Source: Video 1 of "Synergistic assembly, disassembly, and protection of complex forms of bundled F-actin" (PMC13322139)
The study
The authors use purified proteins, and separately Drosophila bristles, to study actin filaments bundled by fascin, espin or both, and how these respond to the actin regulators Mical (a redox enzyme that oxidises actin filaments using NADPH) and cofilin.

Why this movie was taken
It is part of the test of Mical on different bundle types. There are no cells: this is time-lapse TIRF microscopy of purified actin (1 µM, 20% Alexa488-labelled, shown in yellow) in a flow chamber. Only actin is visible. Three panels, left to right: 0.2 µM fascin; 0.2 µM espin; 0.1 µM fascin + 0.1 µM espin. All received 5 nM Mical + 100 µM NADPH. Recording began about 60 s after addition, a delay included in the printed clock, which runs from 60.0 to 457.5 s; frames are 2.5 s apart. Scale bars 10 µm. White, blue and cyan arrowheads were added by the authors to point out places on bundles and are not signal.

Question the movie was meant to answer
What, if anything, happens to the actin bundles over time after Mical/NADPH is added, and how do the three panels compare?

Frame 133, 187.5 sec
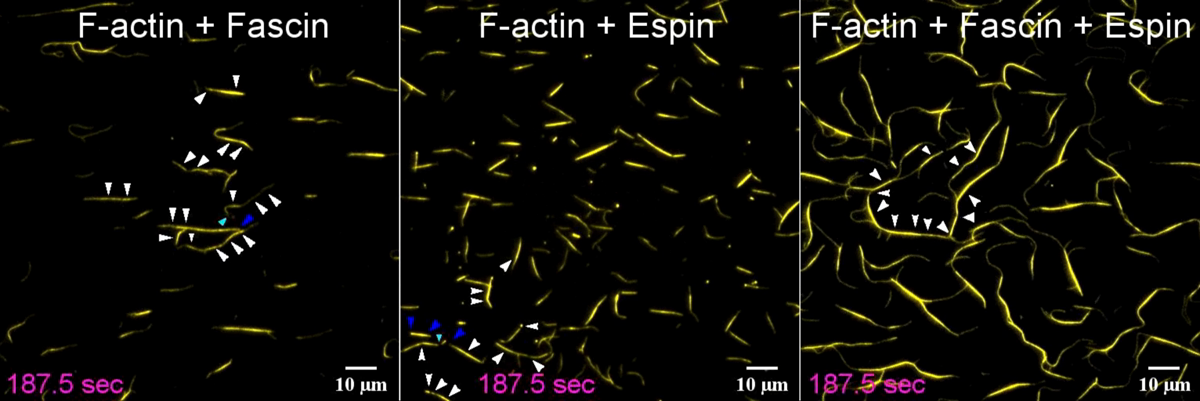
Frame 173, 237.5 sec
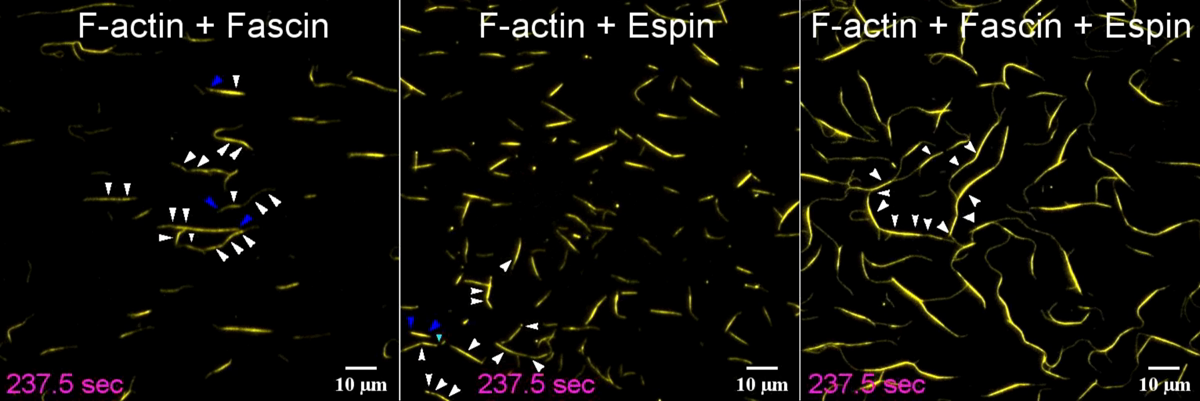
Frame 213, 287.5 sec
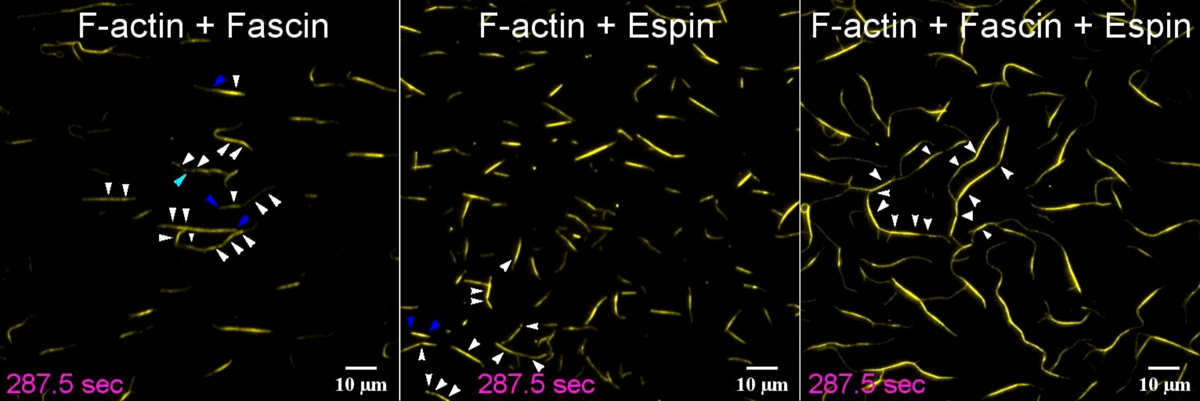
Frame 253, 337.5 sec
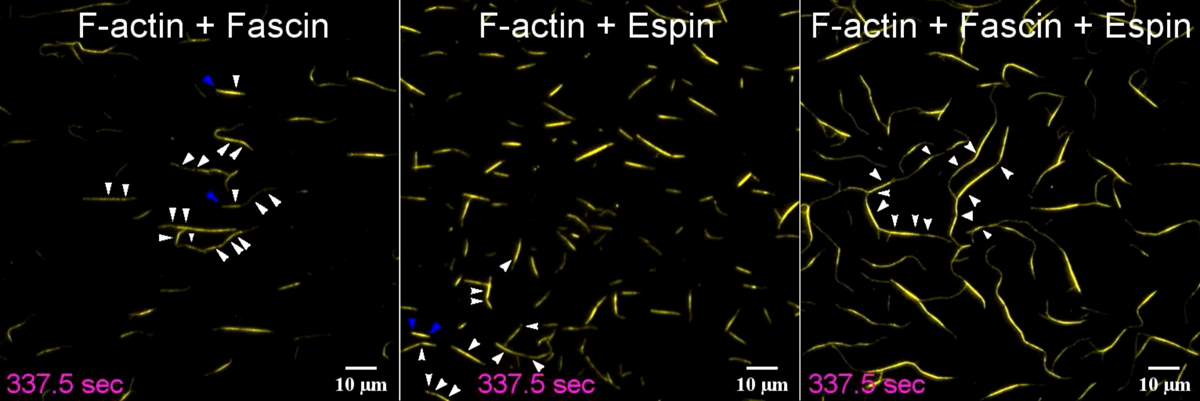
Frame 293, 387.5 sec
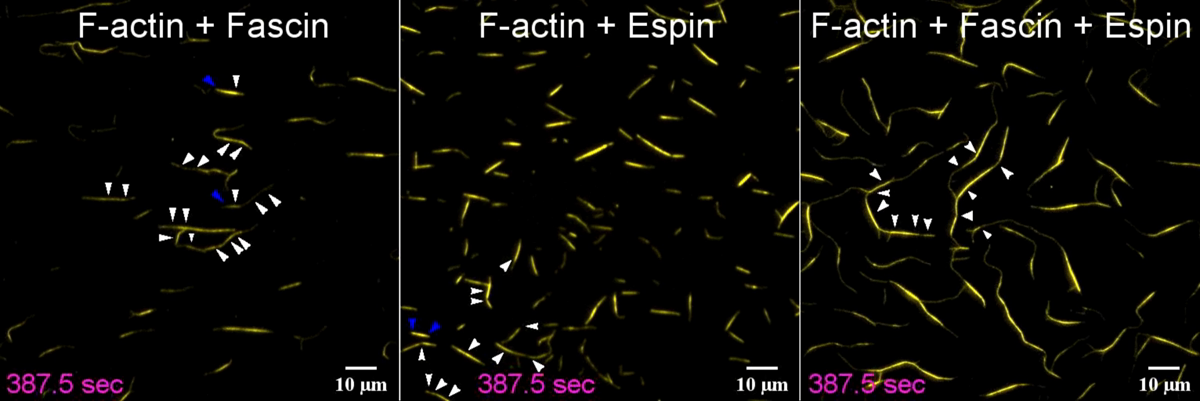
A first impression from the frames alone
A mixed bundle end becomes a closed ring on a bright stem within one frame step, lasts about 100 s, then opens. Seen: no ring at 237.5 s. At 240 s a closed ring about 3 µm across (estimated from the scale bar) caps this bundle, and the stem looks brighter. The ring is still there at 342.5 s, looks like a partial hook at 355 s, and is gone by 387.5 s. The notes missed it. Established: sticky semiflexible filaments can fold back on themselves into 'racket' shapes, trading bending energy for side-to-side contact. Inference: a bundle thinned by Mical may have become flexible enough to fold and be zippered by remaining fascin and espin, then opened as filaments or cross-links were lost. If so, cross-linkers are still capturing new contacts during disassembly, and damage can drive folding as well as cutting. A piece drifting in and landing on the end is the main alternative.

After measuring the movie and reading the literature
Ring on actin bundle is probably a landed piece
In one event, a small closed actin ring appears on a bundle within 2.5 s and opens about 110 s later, but the visible bundle neither shortens nor loses material, so the ring was probably extra actin that came into view and stuck, though its arrival was not seen.

This rests on one ring, on one bundle, at a cropped edge. Three deciding tests could not be run: the uncropped raw field, finer time steps, and mixed bundles without enzyme. Where the ring came from is therefore inferred.

The ring itself is real. It is absent at 237.5 s and complete at 240 s, one true time step because every time point is stored twice. It is about 2.3 um across its arcs. It stays closed until 345-352 s, loses its lower arm at 360-365 s and leaves a thin hook beyond the 387.5 s at which the first reader called it gone.

A bundle that curls its own end must give up length or material. None was lost in the three places measured. The ring box gains about 8,000 units in one step, over thirty times its prior standard deviation, while the lower tail goes 6,494 to 6,423, the upper filament 12,076 to 12,139, and the bright ridge is not shorter. One stem window rises by 4% and stays up, a longer one by 1%; the stem is near saturation, so some new material along it cannot be ruled out. At opening the stem does not lengthen or brighten. Panel mean and neighbours do not jump, excluding focus change or splicing.

So actin was added to the view. Other compact pieces also arrive in single steps: about 4 of the 8 other step-ups in this movie, by eye, and many in both other movies, including cofilin without Mical. None of those inspected is a ring, which counts against treating this as routine. I think a curled piece landed (about 72%). The main rival (about 18%) is a hidden arm of the same bundle: faint material lies on that side, a thin arc later joins the tip to the edge, and the signal creeps up just before the event.

Loops are not evidently caused by folding under Mical. Loops already exist at 60 s, and the one I followed opened; closed holes also exist with cofilin only. Neither is a disassembler-free control.

I found no mention of this ring in the passages read, and Fig. 4C crops it out. Fig. S3 and several others were not opened. The nearest known result is the paper's own statement that disassembled fragments can come together, echoed in its review history. Micrometre actin rings with passive cross-linkers are known, and the 1% methylcellulose used may itself make actin sticky. What remains new is one ring-shaped example.

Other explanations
1. In-plane fold of the visible bundle into a racket: <5%. For: ring sits exactly on the tip; +4% in one stem window. Against: no shortening, no loss, total signal rises.
2. An off-panel or out-of-plane arm of this same bundle swung in, already curled or folding: about 18%. For: haze and thin side twigs lie left of the stem beforehand; a thin arc joins tip to edge after opening; slight rise before the event. Against: haze beside the stem does not fall (cross-section). Cannot be excluded on the cropped movie.
3. Growth or bundling on the spot: about 2%. The ring is complete in 2.5 s.
4. Focus change, splice or display artefact: <2%. Panel mean 12.92 to 12.90; neighbours and other panels do not jump.
5. Loops as a Mical effect in general: not supported. Two loop-ended or looped structures are present at 60 s in this panel (near 935,60 and 857,214); I followed one, and it opened (1 of 1). Closed holes also exist in the cofilin-only mixed panel (6 counted at frame 31). But Mical was already present for 60 s in the first case, and cofilin in the second, so neither is a disassembler-free control.

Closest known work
Nearest: PMC13322139 (source, opened): fragments of disassembled bundles re-associate, stated for Mical + cofilin. Left as new: only the ring shape of one arriving piece, with Mical alone, and its opening about 110 s later.
PMC8319318 (opened, passages): anillin makes actin rings several um wide in methylcellulose, and disassembly enhances their constriction. Same: rings held by passive cross-linkers. Differs: cross-linker; theirs constrict, this one opens.
PMC4364982 (opened, passages): bundled actin forms closed rings in the smallest chambers, and bundles buckle on debundling. Differs: confinement, ions/PEG/filamin.
PMC2443286 (opened, passages): methylcellulose alone bundles actin from 0.2%; the 1% here may give sticky contacts without fascin or espin. Differs: 9.5 uM actin; no rings in the passages read.
PMC10949937 (not opened, abstract only): fascin bundling slows cofilin disassembly.
Lau, Prasad and Dogic 2009, seen only as a reference in PMC8319318, not read.

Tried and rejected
Folding of the visible bundle: rejected, signal is added and none is lost. Clear stem brightening: not found; +1% in one window, +4% sustained in another, near saturation. Splice or focus jump: rejected. Tracking the ring in before it landed: failed, only a slight rise in the two preceding time points. Closed-hole counter: misses this ring (centre about 80, above its threshold of 28, and at the border), so its zeros were not used. Arrival counts in checks were read by eye and the detector ranks strong steps, so they are not rates. Racket folding of actin bundles under Mical was not found in titles and abstracts, which is weak evidence.

